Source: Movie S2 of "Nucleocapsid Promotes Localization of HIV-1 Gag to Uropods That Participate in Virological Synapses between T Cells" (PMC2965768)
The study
The authors express fluorescently tagged Gag, the main structural protein of HIV-1, in human T cells and use microscopy to ask where it sits in polarized cells and whether that matters for cell-to-cell virus spread. A polarized T cell has a leading edge at the front and a protrusion called the uropod at the rear.

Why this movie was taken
It is a live view of infected cells mixed with target cells. Primary human T cells were infected with VSV-G-pseudotyped HIV-1 encoding Gag-YFP (green) and cocultured with fresh primary T cells from the same donor, the targets, stained with the dye CMAC (blue). A fluorescently labelled antibody marks PSGL-1, a surface protein used as a uropod marker (red). Yellow means Gag and PSGL-1 signals overlap. Single panel, colours overlaid. Images were taken every 30 s for 20 min (41 frames). No clock or scale bar is visible.

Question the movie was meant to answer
Does the infected cell touch target cells, with which part of its surface, and how long do any contacts last?

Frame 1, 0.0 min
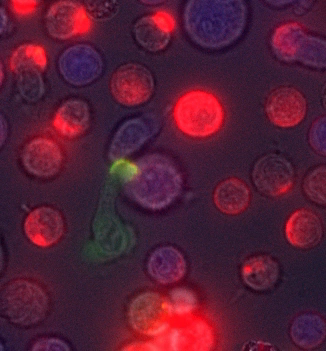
The infected primary T cell is already strongly polarized and touching target cells with its rear. Its broad front body contains the nucleus and spreads into thin lobes that look like a leading edge, then narrows into a long stalk ending in a knob. PSGL-1 marks that knob as the uropod. Gag-YFP is concentrated there too, while the cell body holds only a dim, diffuse signal, probably mostly cytosolic Gag that has not assembled.

From other work, actin polymerization pushes the front of a migrating T cell, while myosin II contraction and ERM-linked adhesion proteins such as PSGL-1 shape the uropod. Gag binds the inner plasma membrane and multimerizes into budding particles, so a Gag-rich uropod could present virus wherever it touches another cell.

Here the uropod abuts two CMAC-stained targets, one elongated and one large and round. One frame cannot show whether they adhere or merely lie side by side, nor whether virus passes between them. The following frames test whether the contacts survive as the infected cell moves. Many neighbours without clear Gag signal also cap PSGL-1 on one side, so this polarity does not require infection; others are round with PSGL-1 spread more evenly. A second, rounder cell beside a bright cluster has weaker Gag signal.

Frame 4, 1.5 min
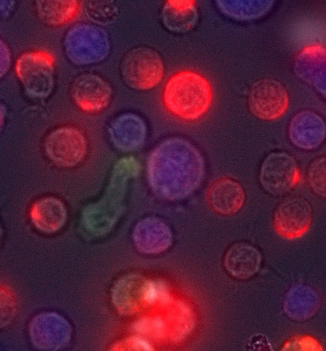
The infected cell keeps its uropod toward both targets, but its contact with the large one is loosening. For the first half minute the Gag-rich knob stays pressed between them. By 1.0 min it has narrowed, with a small Gag- and PSGL-1-positive point reaching the large target, probably membrane still attached there as the cells separate. By 1.5 min a thin gap has opened and no link is visible. The smaller target has changed from elongated to round, probably by retracting its own protrusions, yet stays next to the uropod tip.

The infected cell still remodels its front: two spread lobes at 1.0 min are drawn in by 1.5 min, as expected if actin-driven protrusion gives way to contraction.

Gag and PSGL-1 dim together at the uropod between 0.5 and 1.0 min. Since neither target gains clear Gag signal, a tilt or focus change explains this better than virus transfer. One round neighbour now shows PSGL-1 on one side, so its earlier even signal may have been a cap seen face-on.

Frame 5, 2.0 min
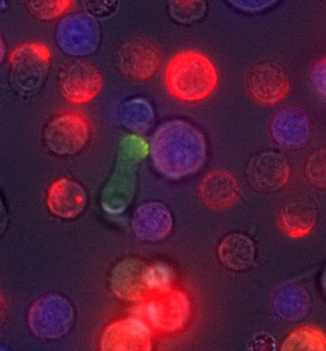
The infected cell draws itself in and presses its uropod back against the large target. Apart from a pale flap at the front, its length falls by about a quarter and the body becomes narrower and rounder, while its long axis turns only slightly. Contraction, probably by myosin II, fits this better than a swing of the body. The gap seen at 1.5 min has closed, but loose neighbours shift at the same time, so adhesion or flow could have brought the cells together. The flap is nearly Gag-free and touches a third CMAC-stained target, possibly as a new lamellipodium.

With the knob now in sharper focus, its Gag resolves into puncta along the membrane facing the two targets, densest opposite the large one and partly overlapping PSGL-1. These are probably patches of multimerized Gag or clustered particles at the plasma membrane, which this resolution cannot separate. The earlier dimming was therefore mostly the knob leaving the focal plane, since other cells stayed sharp, and the gap at 1.5 min need not have been a complete detachment. Neither target shows clear Gag puncta, so there is contact but no evidence of transfer.

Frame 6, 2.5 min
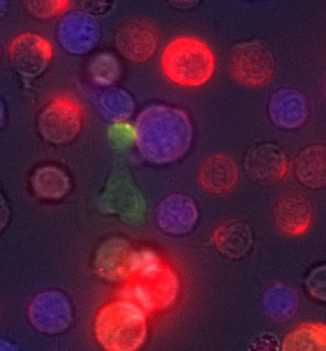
The infected cell is polarizing again: its front respreads and its body swings about 25° around the uropod, which stays engaged with the same two targets. The rounded body has flattened into a wedge with broad lobes, probably through renewed actin-driven protrusion. The stalk behind it is drawn out and thin, as if the body pulls away while the rear stays held.

The knob and both targets shift together while the third target moves the opposite way, favouring cell–cell adhesion over anchorage to the substrate. This is not decisive, since other loose cells also shift. Gag and PSGL-1 now overlap along the membrane facing both targets, whereas the front has only dim, diffuse Gag and no PSGL-1 enrichment. Uropod membrane is therefore what these targets meet.

The third target, which the pale flap touched at 2.0 min, is now separated from the infected cell by a clear gap, so that front contact lasted less than a minute. Neither target at the uropod has gained distinct Gag puncta.

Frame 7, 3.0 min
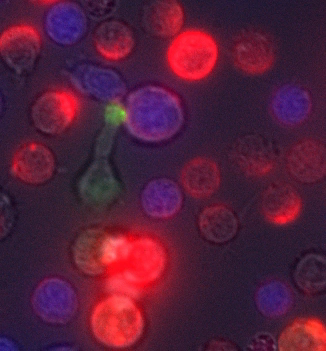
The infected cell's uropod holds on to both targets while its cell body pulls away or is swept aside, stretching the stalk between them into a long, well-defined tube. The knob and large target travel together with almost unchanged spacing, and the body swings to a new angle. This strengthens the case for cell–cell adhesion, although uneven shifts among the neighbours suggest that flow also moves cells.

The front lobes seen at 2.5 min are gone and the body is teardrop-shaped, so the respreading was short-lived. Contraction or loss of front adhesion could explain this; the blurred front edge may mean that it has lifted.

The knob is now smaller, with its brightest Gag, partly overlapping PSGL-1, in a spot against the large target. This is probably a dense patch of assembled Gag, though focus may sharpen it. The smaller target has elongated again, yet its near end still meets the knob, so contact tolerates its shape changes. Neither target shows clear Gag puncta.

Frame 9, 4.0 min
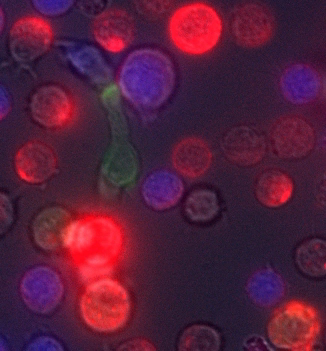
The infected cell makes another short-lived bid to advance while its uropod stays with both targets. At 3.5 min its front forks into two rounded lobes, one toward the third target. By 4.0 min the body is a compact oval with only a faint flap left. Actin probably drove competing protrusions that failed to gain a lasting hold and were then drawn in. The body ends up near the third target, but no firm contact is clear.

The large target shifts around the uropod tip, so Gag-rich membrane now meets a different part of its edge; this suggests a junction that can pivot or slide. That target also extends a small ruffled protrusion away from the contact. The smaller target stretches into a spindle, its tapered end still on the tip, perhaps under tension.

Gag fades at 3.5 min and returns as a band at the tip by 4.0 min, probably because of focus. PSGL-1 overlap is weaker, and neither target shows clear Gag puncta.

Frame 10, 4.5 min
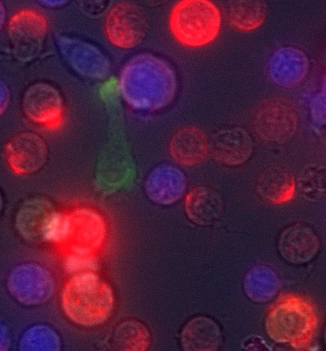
The infected cell keeps its uropod against both targets while its front spreads again, this time as a short, ruffled skirt rather than distinct lobes. The body broadens toward that edge, consistent with renewed actin-driven ruffling, but it gains little ground and the stalk stays drawn out. Many loose neighbours shift noticeably and unevenly, whereas the knob and its two targets barely change their spacing, which again favours adhesion within this trio over chance proximity.

Gag is brighter at the uropod tip, in the corner between the targets, probably mainly through better focus. PSGL-1 overlap there remains weak. A fainter Gag crescent follows the front of the body; it may be thicker cytoplasm around the nucleus or some membrane Gag, so the front is not Gag-free.

Both targets relax: the smaller one shortens from a spindle to a plumper lemon shape, and the large one loses its ruffled protrusion. Contact outlasts both changes, and neither target shows clear Gag puncta.

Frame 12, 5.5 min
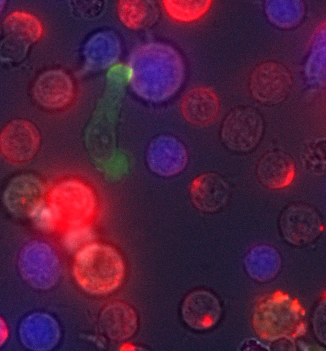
The infected cell keeps its uropod on both targets while its front switches from broad spreading to one directed lobe. At 5.0 min the body fans out on several sides; by 5.5 min it has narrowed around an elongated nucleus and pushed out a single ruffled lobe. One actin-driven protrusion has probably outcompeted the others. The lobe's smooth, diffuse Gag and lack of PSGL-1 favour cytosolic Gag filling a nucleus-free region, so the front crescent at 4.5 min was probably mostly thick cytoplasm too.

At the uropod, Gag sharpens from a spot at 5.0 min into a cap along the tip, brightest and overlapping PSGL-1 where it meets the large target. Focus contributes, but the Gag-dense membrane again faces that contact. PSGL-1 caps on several loose neighbours appear or vanish, probably as those cells roll, whereas this uropod keeps its orientation, as expected of an adherent cell.

The smaller target rounds up, then trails a thin process away from the knob without losing contact. Neither target shows clear Gag puncta.

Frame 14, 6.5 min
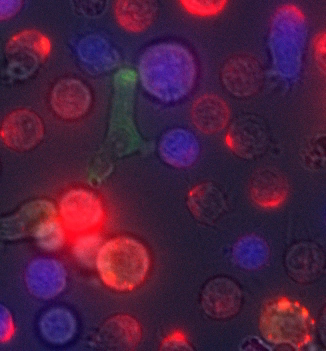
The infected cell replaces its single front lobe with two competing protrusions while its uropod stays beside both targets. By 6.0 min the lobe is drawn in; by 6.5 min a short process nearly reaches the third target and a longer, pale one extends toward the bright cluster. Both are Gag-poor apart from a faint signal at the longer one's tip, and neither makes a clear firm contact.

At 6.0 min, Gag and PSGL-1 cap the uropod where it meets both targets. By 6.5 min Gag looks like a spot within the knob, PSGL-1 overlap has faded and a thin dark line borders the large target. Focus or slight loosening could explain this. The smaller target still touches the tip, and neither target gains clear Gag puncta.

The weaker Gag cell also polarizes, spreading a pale lobe away from the cluster, so its rear probably faces its neighbours. A distant CMAC-stained target elongates with PSGL-1 opposite its ruffled end, supporting PSGL-1 as a rear marker in a cell without clear Gag.

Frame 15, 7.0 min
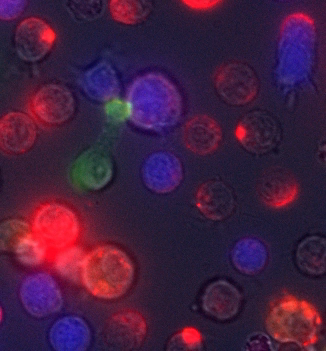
The infected cell abandons both front protrusions and rounds up, but its uropod stays wedged between the two targets. The processes toward the third target and the cluster are gone, so neither gained a lasting hold; contraction or loss of front adhesion could explain this. The body is now a ball at the end of a thin, faint stalk, and its blurred Gag-rich side is probably thick cytoplasm in a partly lifted cell.

The uropod has condensed into a compact knob with bright Gag all round. Gag and PSGL-1 overlap most strongly where it meets the large target, and the dark line seen there at 6.5 min has closed. Any loosening was therefore brief or only apparent. The knob and both targets are displaced in broadly the same direction and stay together, although neighbours also drift, so flow probably contributes. The smaller target now tapers onto the knob while extending thin processes away from it. Neither target shows distinct Gag puncta, so contact persists without evidence of transfer.

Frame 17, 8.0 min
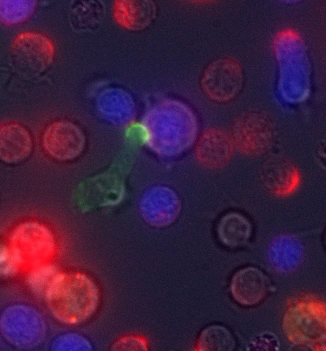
The infected cell re-extends from its rounded state while the uropod stays fixed between the same two targets. By 7.5 min the stalk has thickened and filled with diffuse Gag while the body beyond it is pale and thin, as if cytoplasm carrying unassembled Gag had pooled in the stalk. By 8.0 min the stalk has slimmed and the body spreads a ragged lobe sideways, away from the third target. A round dark spot near its edge resembles one seen beside the bright cluster at 6.0 min, so it is probably a loose particle rather than a vacuole.

The knob and both targets travel together by nearly the same amount while most neighbours move much less, the best evidence yet for adhesion, although the third target drifts partly the same way. Gag rims the knob, overlapping PSGL-1 most where it meets the large target. The smaller target retracts its thin processes and rounds up, still touching the tip. Neither target gains clear Gag puncta.

The weaker Gag cell has drifted almost out of view. A larger round cell in the bright cluster carries a small spot of overlapping Gag-channel and PSGL-1 signal at its edge, so the two can cluster together without a visible uropod, if its signal is Gag rather than autofluorescence.

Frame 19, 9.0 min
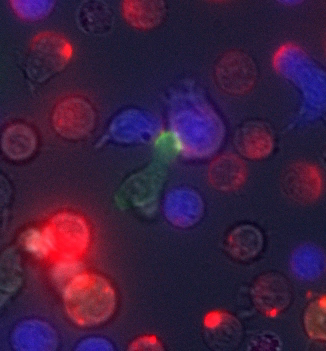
The infected cell keeps its uropod on both targets while each target protrudes more actively. The large target throws out a broad ruffled lobe away from the uropod and swings partway around the knob; the smaller one also swings, elongates and trails a thin process. Actin-driven movement in the targets therefore fails to break either contact. The infected cell pulls in its ragged lobe and extends two short ones, one containing diffuse Gag and one pale; its stalk thickens, and by 9.0 min the pale lobe lies right beside the third target, too close to tell touch from near approach.

Gag and PSGL-1 now overlap at both contacts, though some of that PSGL-1 could belong to the targets. Neither target gains clear Gag puncta.

An unstained neighbour concentrates PSGL-1 opposite its fine projections by 8.5 min, again showing rear polarity without clear Gag.

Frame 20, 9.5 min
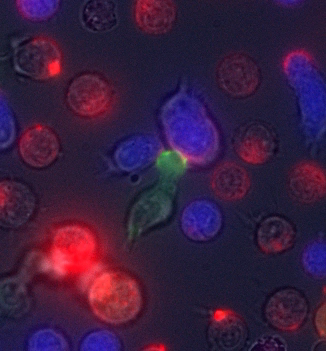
The infected cell streamlines into one tapered protrusion while its uropod remains joined to both targets. The two short front lobes are gone and the body is lens-shaped, ending in a thin process with faint streaks of Gag, either a new protrusion or a retracting tail. A clear gap separates the body from the third target, so that approach was another brief one.

The large target has elongated and reduced its broad ruffled lobe to a spike and fine projections. PSGL-1 lines its opposite edge next to the uropod, so some of the overlap there probably belongs to the target, and the two cells now appear to meet rear to rear. Gag forms a rim on the knob facing both targets, brightest at the contacts, but neither target gains clear Gag puncta.

Beside the bright cluster, a stalk now joins the cluster to a pale, faintly Gag-positive body at the field edge. This is probably the weaker Gag cell, which was extending a pale lobe at 6.5 min: its rear seems to stay among its neighbours while its body reaches away, much as the main infected cell does.

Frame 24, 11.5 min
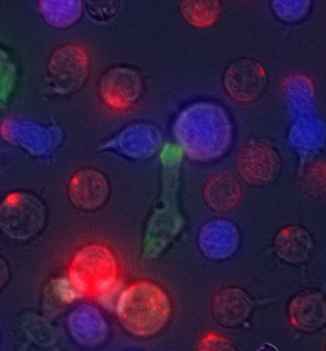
The infected cell's uropod outlasts another cycle of body collapse and respreading, and keeps both targets even as they change shape. The stalk lengthens into a narrow tube by 10.5 min, the body contracts to a small Gag-bright ball at 11.0 min, then it respreads into a lobed wedge by 11.5 min. The ball's brightness is probably thicker cytoplasm in a partly lifted cell. Rear adhesion evidently does not depend on a spread front. At 10.0 and 11.0 min Gag resolves into separate puncta all around the knob, probably assembly patches, rather than only at the contacts.

The large target draws in its fine projections, and its last pale lobe is gone by 11.0 min, leaving a sphere. The smaller one rounds, then tapers away from the knob, its blunt end still on it. As the large target rounds, its PSGL-1 arc beside the knob fades by about half while the knob's Gag persists, supporting a target contribution to the earlier overlap, though focus may contribute. Neither target gains distinct Gag puncta.

Another Gag-positive cell enters at the edge, without visible target contact.

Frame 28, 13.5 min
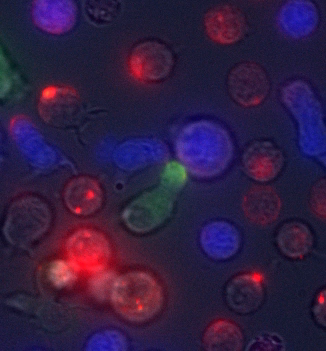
The infected cell gives up its extended shape and draws its body back toward the uropod, which stays with both targets. At 12.0–12.5 min its tapered front nears the bright cluster without clear contact; by 13.0 min the tip is gone, and by 13.5 min a short, broad stalk filled with diffuse Gag joins a pear-shaped body. While the body retracts after 12.5 min, the knob and large target hold almost the same spacing, so the rear is the firmer anchor. Myosin contraction after loss of front adhesion probably drives this.

The smaller target narrows into a neck at the knob by 12.5 min, broadens and then lies sideways, its near end still beside the tip. Gag and PSGL-1 overlap mainly facing the large target; neither target gains clear Gag puncta.

The Gag-positive cell at the edge shows a Gag-dense end tipped with fine spikes at 12.0–13.0 min, without clear PSGL-1 or target contact. Spikes without PSGL-1 suit a leading edge full of cytosolic Gag better than a uropod.

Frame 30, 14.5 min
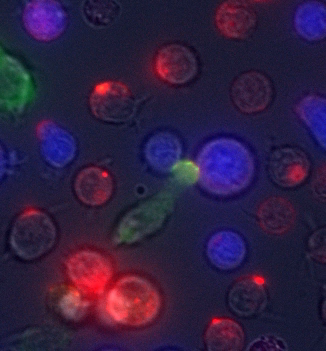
The infected cell makes another brief attempt to advance while its uropod keeps both targets. At 14.0 min the drawn-back body opens into two pale lobes, one ending in a fine point, and diffuse Gag fills the broad stalk behind them. By 14.5 min these have given way to a single spindle pointing toward the bright cluster but not touching it, probably because competing actin-driven protrusions resolved into one. A Gag patch near its tip lacks PSGL-1 and may be thick cytoplasm, though local membrane Gag is possible.

The large target swings partway around the knob at nearly constant distance, supporting a junction that pivots without breaking. The smaller target retracts into a sphere, still touching the knob. Gag and PSGL-1 now overlap on the membrane facing both, but neither target gains clear Gag puncta.

More of the Gag-positive cell at the edge is now visible, with Gag strongest along one margin but no clear PSGL-1 or target contact, so its polarity remains unresolved.

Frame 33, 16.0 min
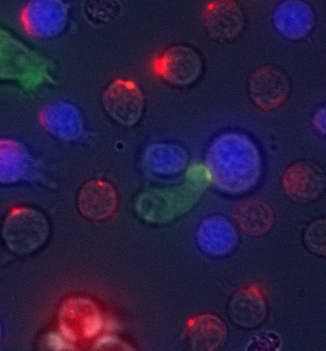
The infected cell drops its advance toward the bright cluster and draws its body back to the uropod, which keeps both targets. The tapered spindle becomes blunt with a pale ruffled edge by 15.0 min, and by 16.0 min a short, thick trunk curls under the smaller target. The cluster also drifts away. Myosin-driven contraction after the front lost its hold is likely, and the tip's Gag patch disappears with the spindle, favouring thick cytoplasm.

The knob and large target keep nearly constant spacing, and Gag and PSGL-1 overlap narrows to the membrane facing that target. The smaller target flattens and spreads a pale skirt, still beside the knob. Neither gains clear Gag puncta.

The Gag-positive cell at the edge now tapers to a Gag-dense, spiky end without clear PSGL-1 or target contact, again most like a ruffling front. At 15.0–15.5 min the stalk of the weaker Gag cell is clear once more, joining its round part in the cluster to a pale, faintly Gag-positive body, so its rear has probably stayed among the same neighbours since about 9.5 min.

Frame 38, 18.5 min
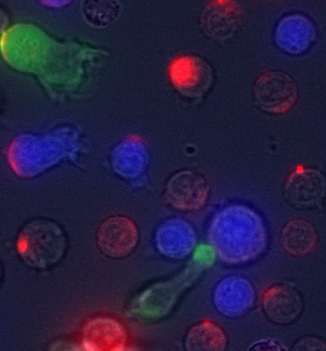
The infected cell renews its advance, and its uropod stays with both targets. The body puts out a small stalked lobe at 16.5 min, then by 17.0 min a Gag-positive spiky process and a pale lobe against the third target. That front encounter ends by 17.5 min as one tapered body takes over. By 18.5 min it is spindle-shaped on a long, thin stalk, its tip near the bright cluster. The knob and both targets move in roughly the body's direction, farther than most neighbours, so the cell may be towing them; but the third target, touching nothing by then, also moves well over half as far, so flow remains a strong alternative.

At 17.0 min the knob dims and narrow gaps appear beside both targets, but close apposition returns within 30 s. PSGL-1 overlap weakens while Gag remains, with a brief partial return at 18.0 min. Neither target gains clear Gag puncta.

The Gag-positive cell at the edge comes into full view, and its polarity is now plain: a ruffled, spiky end advances, while Gag fills the rounded rear and overlaps PSGL-1 along the rear margin. That margin lies against a small neighbour without CMAC, so this cell has no visible target contact but its rear is not certainly free.

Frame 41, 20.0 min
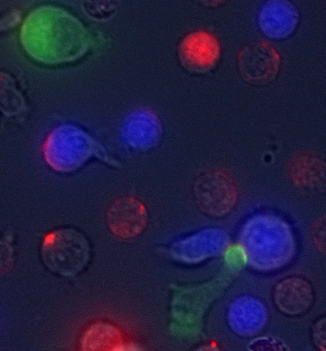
The infected cell's uropod still holds the same two targets as the movie ends, while its front fails once more. The spindle shortens, leaving the bright cluster by 19.5 min, as contraction or lost front adhesion would produce. By 20.0 min the body respreads into a broad wedge, probably through actin-driven protrusion, and diffuse Gag fills it. The smaller target extends a process away from the knob, then elongates with its blunt end still on it.

Gag rims the knob, overlapping PSGL-1 between the targets and facing the large one. The trio's drift has turned away from the body's earlier heading, matched by some loose neighbours, so flow weakens my towing suggestion.

The edge Gag-positive cell draws its broad ruffled front into a small tip, without target contact; a small unstained cell still lies at its rear.

Uropod contact therefore lasts essentially the whole movie, apart from brief apparent gaps. It was present at both ends, so 20 min is a minimum. Front encounters were brief, and neither target gained clear Gag puncta: the movie shows durable contact, not transfer.

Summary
The infected T cell works as two mechanically distinct ends: a changeable front and a durable uropod carrying concentrated Gag. At 0.0 min, Gag and PSGL-1 already overlap on the knob beside two CMAC-stained targets, while the front contains mostly diffuse Gag. The front then spreads and collapses repeatedly: it contracts at 2.0 min, forks at 3.5, rounds up at 7.0, contracts again at 11.0, draws back toward the uropod at 13.5, forms a spindle by 18.5 and respreads at 20.0. Alternating actin protrusion and myosin contraction probably drive this, though neither was labelled.

The uropod stays with the same targets throughout, despite apparent gaps at 1.5 and 17.0 min and a possible loosening at 6.5. The large target pivots around the knob through more than 80°, and the smaller repeatedly rounds and elongates. Around 9.5 min the large target itself polarizes, with its PSGL-1-rich side next to the knob. The three cells drift far across the field, largely with the flow that moves their neighbours, so they are held to each other rather than to the substrate. From knob to target centre, the spacing to the large target stays within about half to one and a quarter small-cell diameters, whereas the third target wanders between about one and a third and three. PSGL-1 overlap varies with focus and probably with bleaching, since even its background falls by more than half.

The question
Yes. The infected cell touches two target cells with its Gag-rich, PSGL-1-positive uropod. Contact is present at 0.0 and 20.0 min and in nearly every intervening frame, so it lasts at least 20 minutes; its beginning and end were not recorded. The clearest views are 0.0, 7.0, 13.5 and 20.0 min. Front encounters with the third target, around 2.0, 9.0 and 17.0 min, with a near approach at 6.5, were over within about a minute.

For this cell, the movie answers the question clearly, apart from momentary gaps that a tilted or defocused knob could explain. For infected cells generally it answers only partly: the weaker Gag cell probably keeps its rear among unstained neighbours from about 9.5 min, and the edge Gag-positive cell made no visible target contact. Neither adhesion molecules nor virus transfer is shown, and Gag signal in the targets does not rise. Other work reports that T-cell uropods contact other T cells and that Gag-bearing uropod membrane takes part in virological synapses [PMC3399408].

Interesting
First, the cell is held at its rear while its front repeatedly fails to gain ground. Uropod adhesion may outlast or resist front traction. The persistence is clear; its cause is uncertain, because flow also moves these cells. Blocking ICAM–LFA-1 or Env–CD4 binding, and comparing uninfected cells, would separate ordinary adhesion from virus-dependent adhesion.

Second, Gag is brightest on the side of the knob facing the large target in 26 of 41 frames, where chance would give about 10. Yet contact is not needed for rear polarity: in the study's Movie S1 an isolated migrating cell keeps Gag and PSGL-1 together at its uropod. The edge cell here does the same (18.5 min), but a small unstained cell lies against its rear, so it is weaker evidence. Polarity may therefore precede contact, with contact refining Gag's position. I am moderately sure of the pattern. Following isolated infected cells before and after a target arrives, with super-resolution imaging, would test this.

Third, many cells without clear Gag signal cap PSGL-1, sometimes while round (for example at 7.0 min). This may be intrinsic polarity, or capping caused by antibody crosslinking. The caps are clear; their origin is not. Monovalent Fab labelling or fluorescently tagged PSGL-1 would distinguish these.

